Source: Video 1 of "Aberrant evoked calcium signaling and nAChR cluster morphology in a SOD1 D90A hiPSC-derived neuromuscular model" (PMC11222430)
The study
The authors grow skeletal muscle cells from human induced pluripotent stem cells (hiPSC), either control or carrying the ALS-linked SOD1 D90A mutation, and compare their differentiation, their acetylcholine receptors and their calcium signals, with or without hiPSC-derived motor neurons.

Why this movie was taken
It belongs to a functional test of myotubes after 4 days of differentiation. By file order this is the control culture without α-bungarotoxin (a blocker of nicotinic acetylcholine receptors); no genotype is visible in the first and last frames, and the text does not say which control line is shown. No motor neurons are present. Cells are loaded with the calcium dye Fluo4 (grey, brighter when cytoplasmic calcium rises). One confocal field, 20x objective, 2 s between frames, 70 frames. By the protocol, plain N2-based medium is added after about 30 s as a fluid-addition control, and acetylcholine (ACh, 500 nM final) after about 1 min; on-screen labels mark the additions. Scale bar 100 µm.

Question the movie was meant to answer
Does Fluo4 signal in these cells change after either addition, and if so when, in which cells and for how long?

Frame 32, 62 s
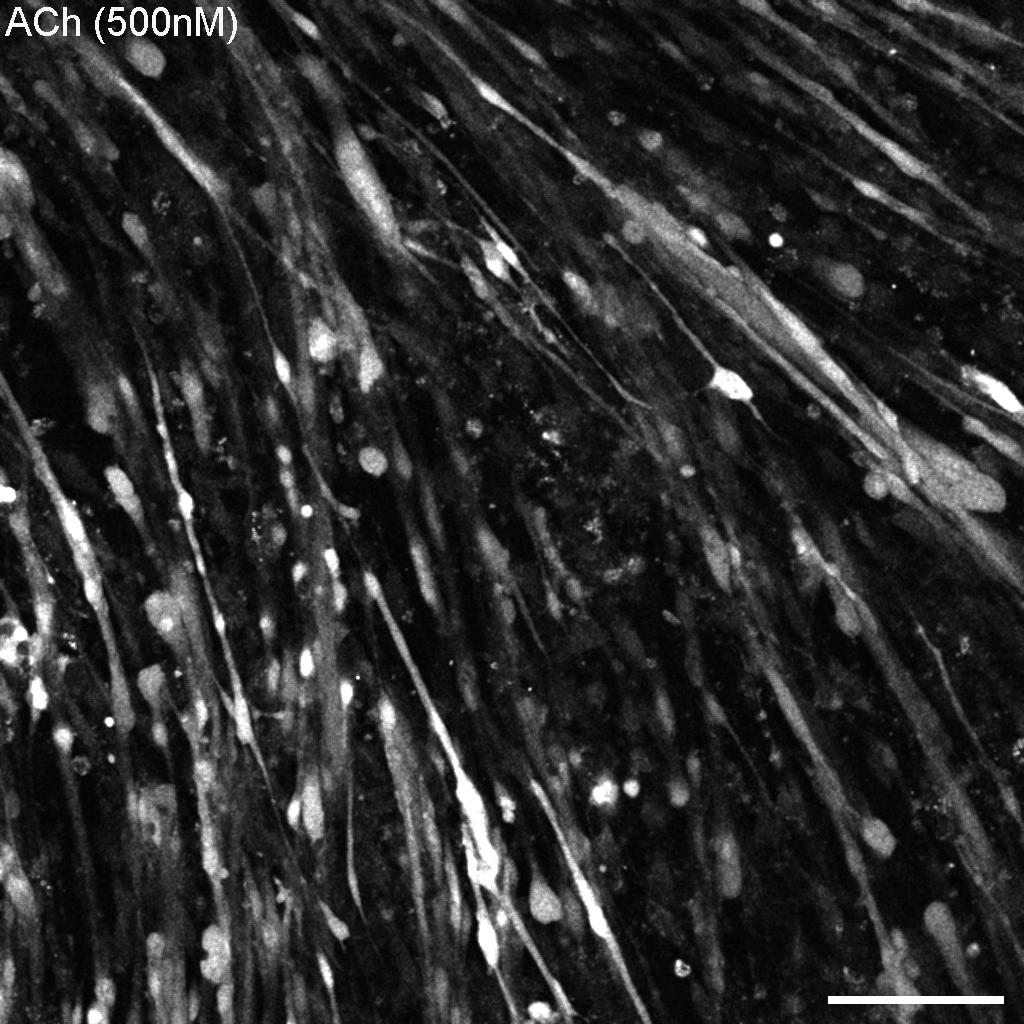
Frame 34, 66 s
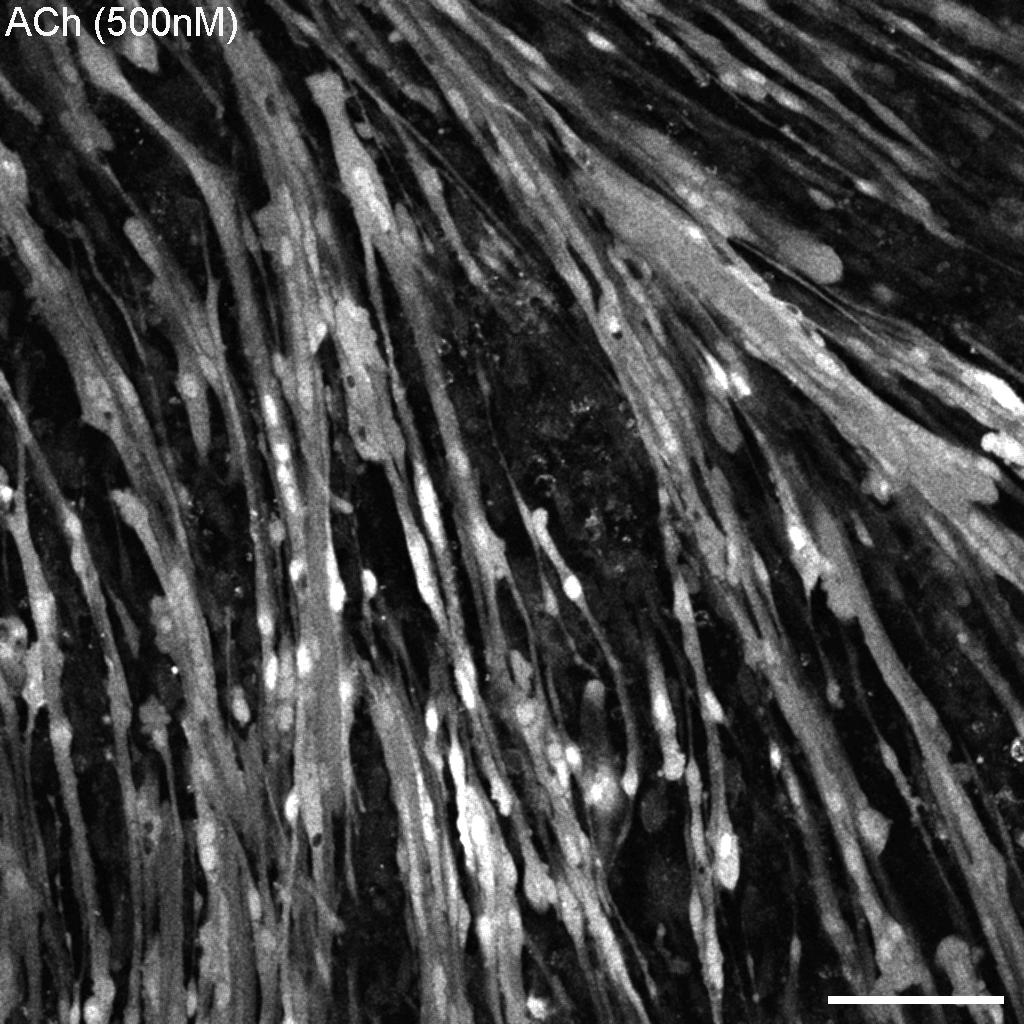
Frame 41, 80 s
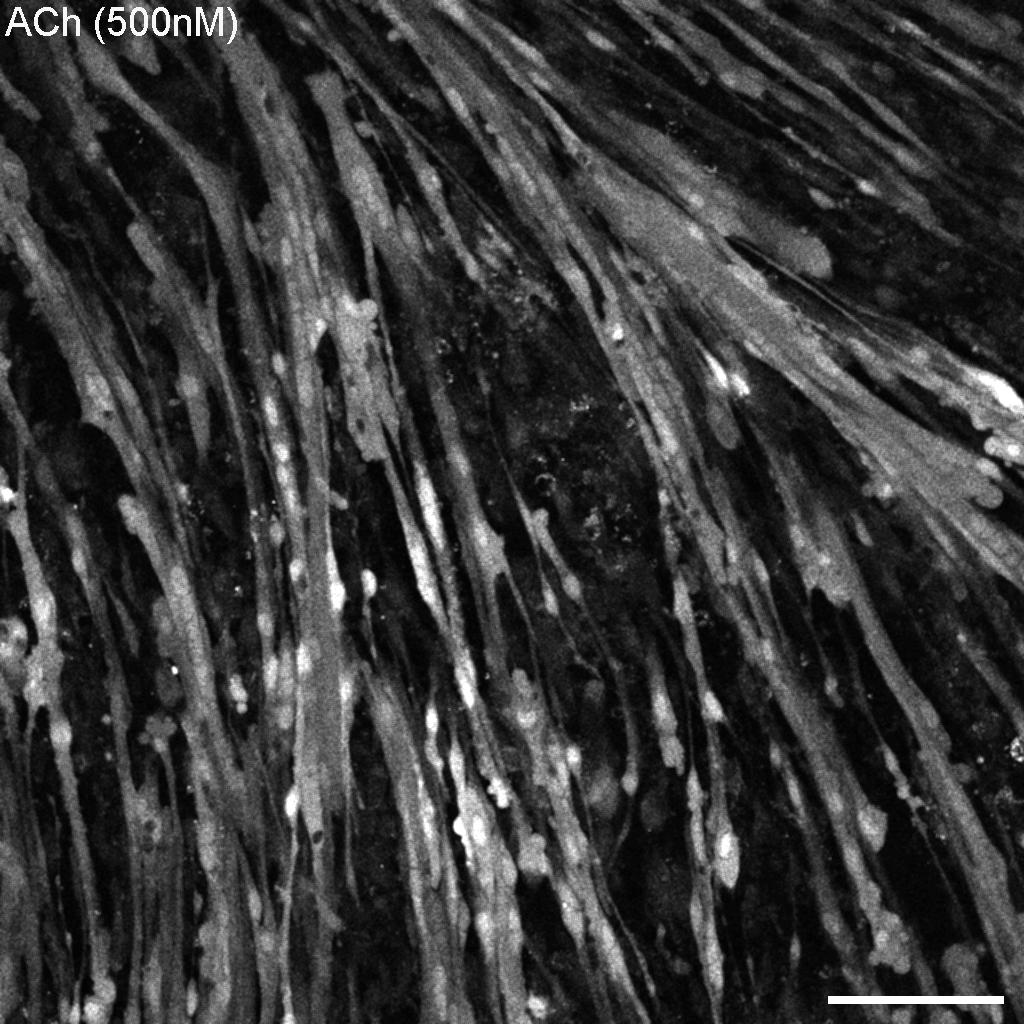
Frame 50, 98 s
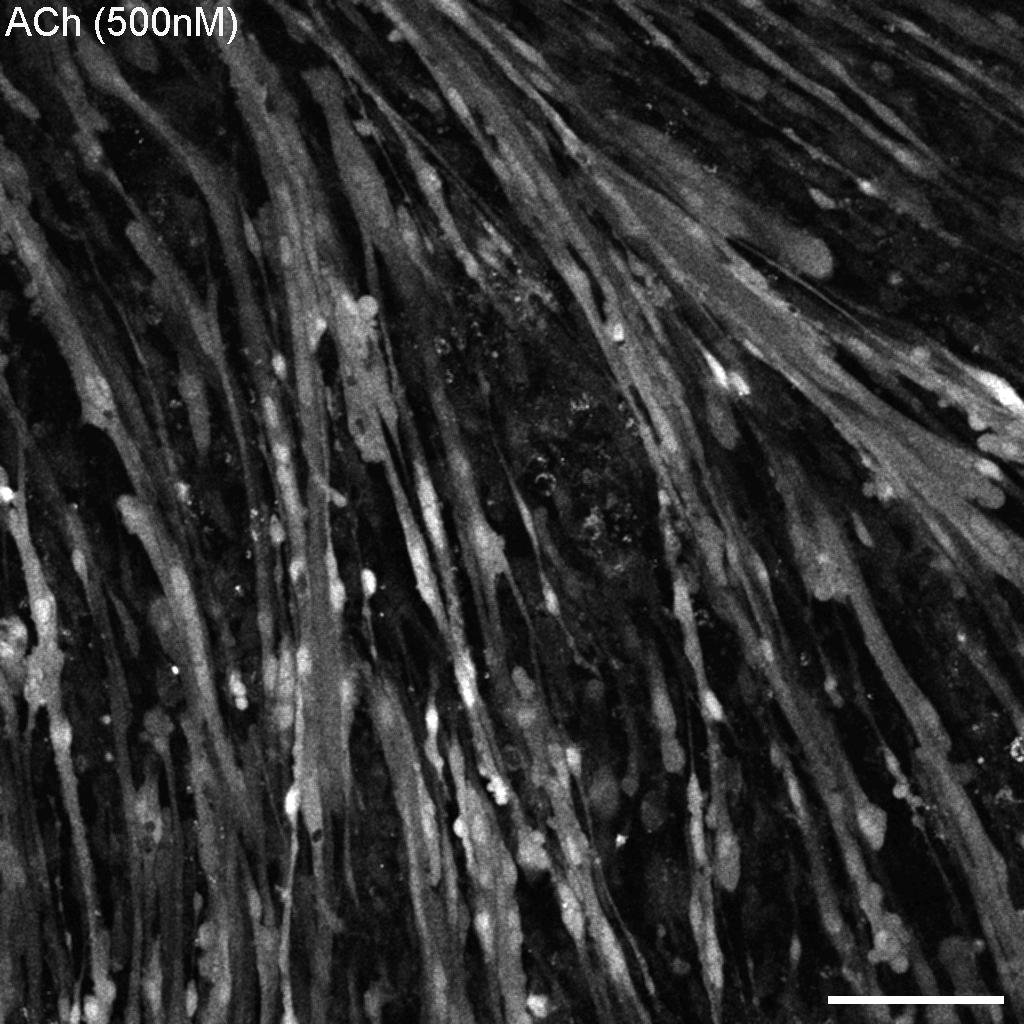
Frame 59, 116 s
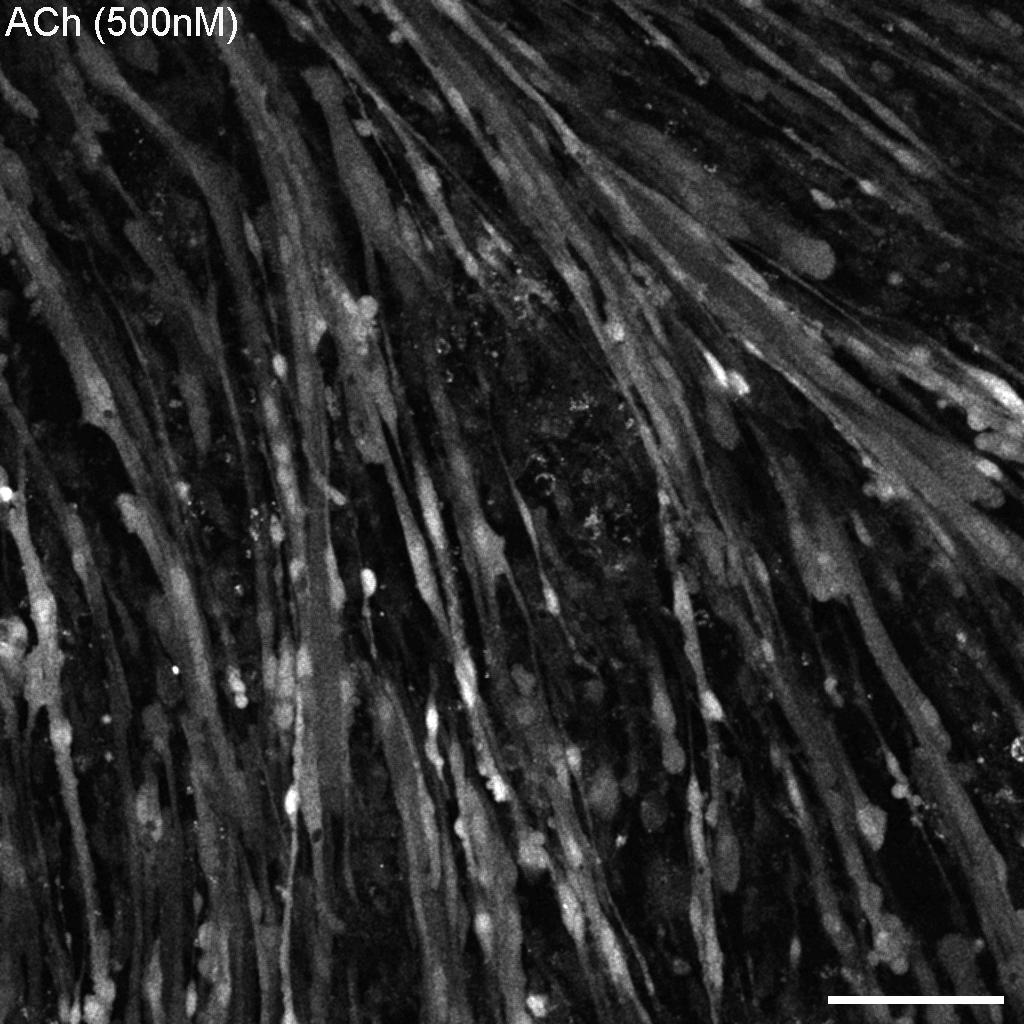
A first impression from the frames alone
Some of the strongest ACh responders look neuron-like rather than like myotubes. Seen: at 62 s several of the brightest cells are compact bodies with thin processes, mostly in a different focal layer from the broad myotubes. Established: hiPSC muscle cultures can contain non-muscle cells, including neural ones, and many neuronal nicotinic receptors (such as α3β4) are insensitive to α-bungarotoxin. Inference: if some of these cells are neural, they could contribute toxin-resistant ACh signals in a culture described as free of added motor neurons, and could release transmitter onto nearby myotubes. Bipolar immature myocytes can look similar, and this movie cannot identify them.

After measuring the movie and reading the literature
Neuron-like acetylcholine responders are probably slender young muscle cells
When acetylcholine is added, a few compact cells with long thin extensions light up and look a little like nerve cells, but their identity was never tested, muscle cells of similar shape appear in the paper's own staining, and the muscle fibres around them respond too, even after a receptor-blocking toxin.

The test that would settle this, staining these cells for muscle and nerve markers, cannot be run on the movies. What cells they are is therefore inferred.

What is seen: after acetylcholine some compact cells with long thin extensions become very bright. Of nine picked by hand in Video 1, one, a diamond-shaped cell, is convincingly neuron-like, with a body of about 26 by 13 µm and a fine process reaching about 107 µm from its centre. It is visible as a responder in two frames only, because the microscope images another plane from 66 s. Bright compact or bipolar cells recur in all three sister movies.

Are they the strongest responders? On screen, yes, with clipping. Relative to rest, nine thin cells rise 7.8-fold (median) and eight broad ones 7.3-fold; the diamond rises at least 6.3-fold. Four of nine thin cells exceed every broad one. When objects are sorted by shape alone, compact ones are not stronger than long ones: 4.5 against 6.4-fold, or 6.2 against 7.3 at a stricter threshold. That class also contains debris and fragments, so it is a weak test of process-bearing cells.

Could they explain the signal that survives α-bungarotoxin? Not as its main direct source. All six broad discs in the two toxin wells rise 4.2- to 6.8-fold, and long objects rise at least as much as compact ones. Yet five of seven picked thin cells in those wells exceed every broad disc beside them. This goes against calling them entirely ordinary; it could reflect lower toxin sensitivity, brighter cells having been picked, or one well per condition. Compact objects do not respond earlier than long ones at 2 s resolution, which gives no support to their driving the myotubes, but faster release was not tested.

Most likely they are slender young muscle cells. In the paper's Figure 1B, control cultures contain compact myogenin-positive cells with long thin myosin-positive extensions at day 0, and thin myosin-positive strands at day 4. Cultures came from purified myoblasts. But about 42% of day-4 control nuclei lie outside myosin-positive cells, so other cell types have room, and the diamond is the best candidate. Neuronal cells are known in day-80 stem-cell muscle cultures (PMC9034463).

The paper reports the toxin-resistant signal and suggests muscarinic receptors, untested; it averages hand-outlined myotubes and does not score these cells. Its Supplementary Figure S1 could not be viewed. In sum, the cells are real, their neural identity is untested, and the idea is of modest interest.

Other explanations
1. Neural contaminants (about 25% for the diamond, about 10% for any other picked cell). For: shape; a neuronal cluster in hiPSC muscle cultures (PMC9034463); 5 of 7 toxin-well discs high. Against: that source is a day-80 culture, not replated myoblasts; no marker or blocker here.
2. Such cells are the main direct source of the toxin-resistant signal (under 5%). Against: in Video 3 and 4 all 6 broad discs rise, offset-corrected F/F0 4.2, 4.6, 6.3 and 4.6, 5.3, 6.8; long objects 6.2 (n=30) vs compact 4.3 (n=117), p=0.002, and 5.7 (n=29) vs 4.6 (n=158), p=0.020; at the stricter threshold no difference (p=0.48, 0.28; long n=6 and 5). For: thin discs 2.1, 5.3, 6.4, 8.3 (Video 3) and 8.5, 8.6, 12.2 (Video 4); so they may have a larger residual per cell. One well per condition; different fields, so block per cell was not measured.
3. They drive neighbouring myotubes by release (under 5%). At 2 s, compact objects do not lead long ones in Videos 2-4; in Video 3 they lag slightly in all four row bands. Release faster than 2 s, or local effects of single cells, was not tested.
4. Mesenchymal cells (about 10% for the diamond; inference).
5. Optical section through a broader tube: true for some thin examples, unlikely for the diamond (inference).

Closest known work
Nearest opened: PMC9034463 (passages): scRNA-seq of day-80 hiPSC muscle cultures finds neuronal cells beside myogenic and mesenchymal ones. Same: neural cells can occur in hiPSC muscle culture. Differs: later, no replated myoblasts, no ACh or calcium imaging.
PMC11222430 (source, opened): toxin-resistant ACh signal and slender MyoG/MYH1+ cells.
PMC7712960 (passages): hiPSC myotubes bearing αBGT-labelled receptors. PMC5920060, PMC8894063, PMC5924987 (passages): nothing on neuronal ACh responses found. PMC7349825 (abstract only): deliberate muscle-motor neuron co-differentiation.
Left as new: only a suggestion that one cell in this assay might be neural. No opened paper tests ACh responses of such contaminants.

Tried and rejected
Diamond decay after frame 33: plane changes. Process disc of the diamond gave F/F0 1.2 because it was off the process. Uncorrected ratios in a check were replaced by offset-corrected ones. Earlier wording that local spread around thin cells was absent is withdrawn: it had not been tested then; a check tests only class-level onset. Onset, half-rise frames: Video 2 compact 41/144/1 at frames 31/32/33 (n=186), long 7/22 (n=29); Video 4 compact 63/78 (n=141), long 17/11 (n=28) at 31/32; Video 3 most compact at 34-36, most long at 34. Discs were chosen by eye, knowing brightness, so thin discs are biased towards bright cells. Video 2 (no toxin): 1 thin disc 3.6 vs broad 3.2, 4.6, 2.6.

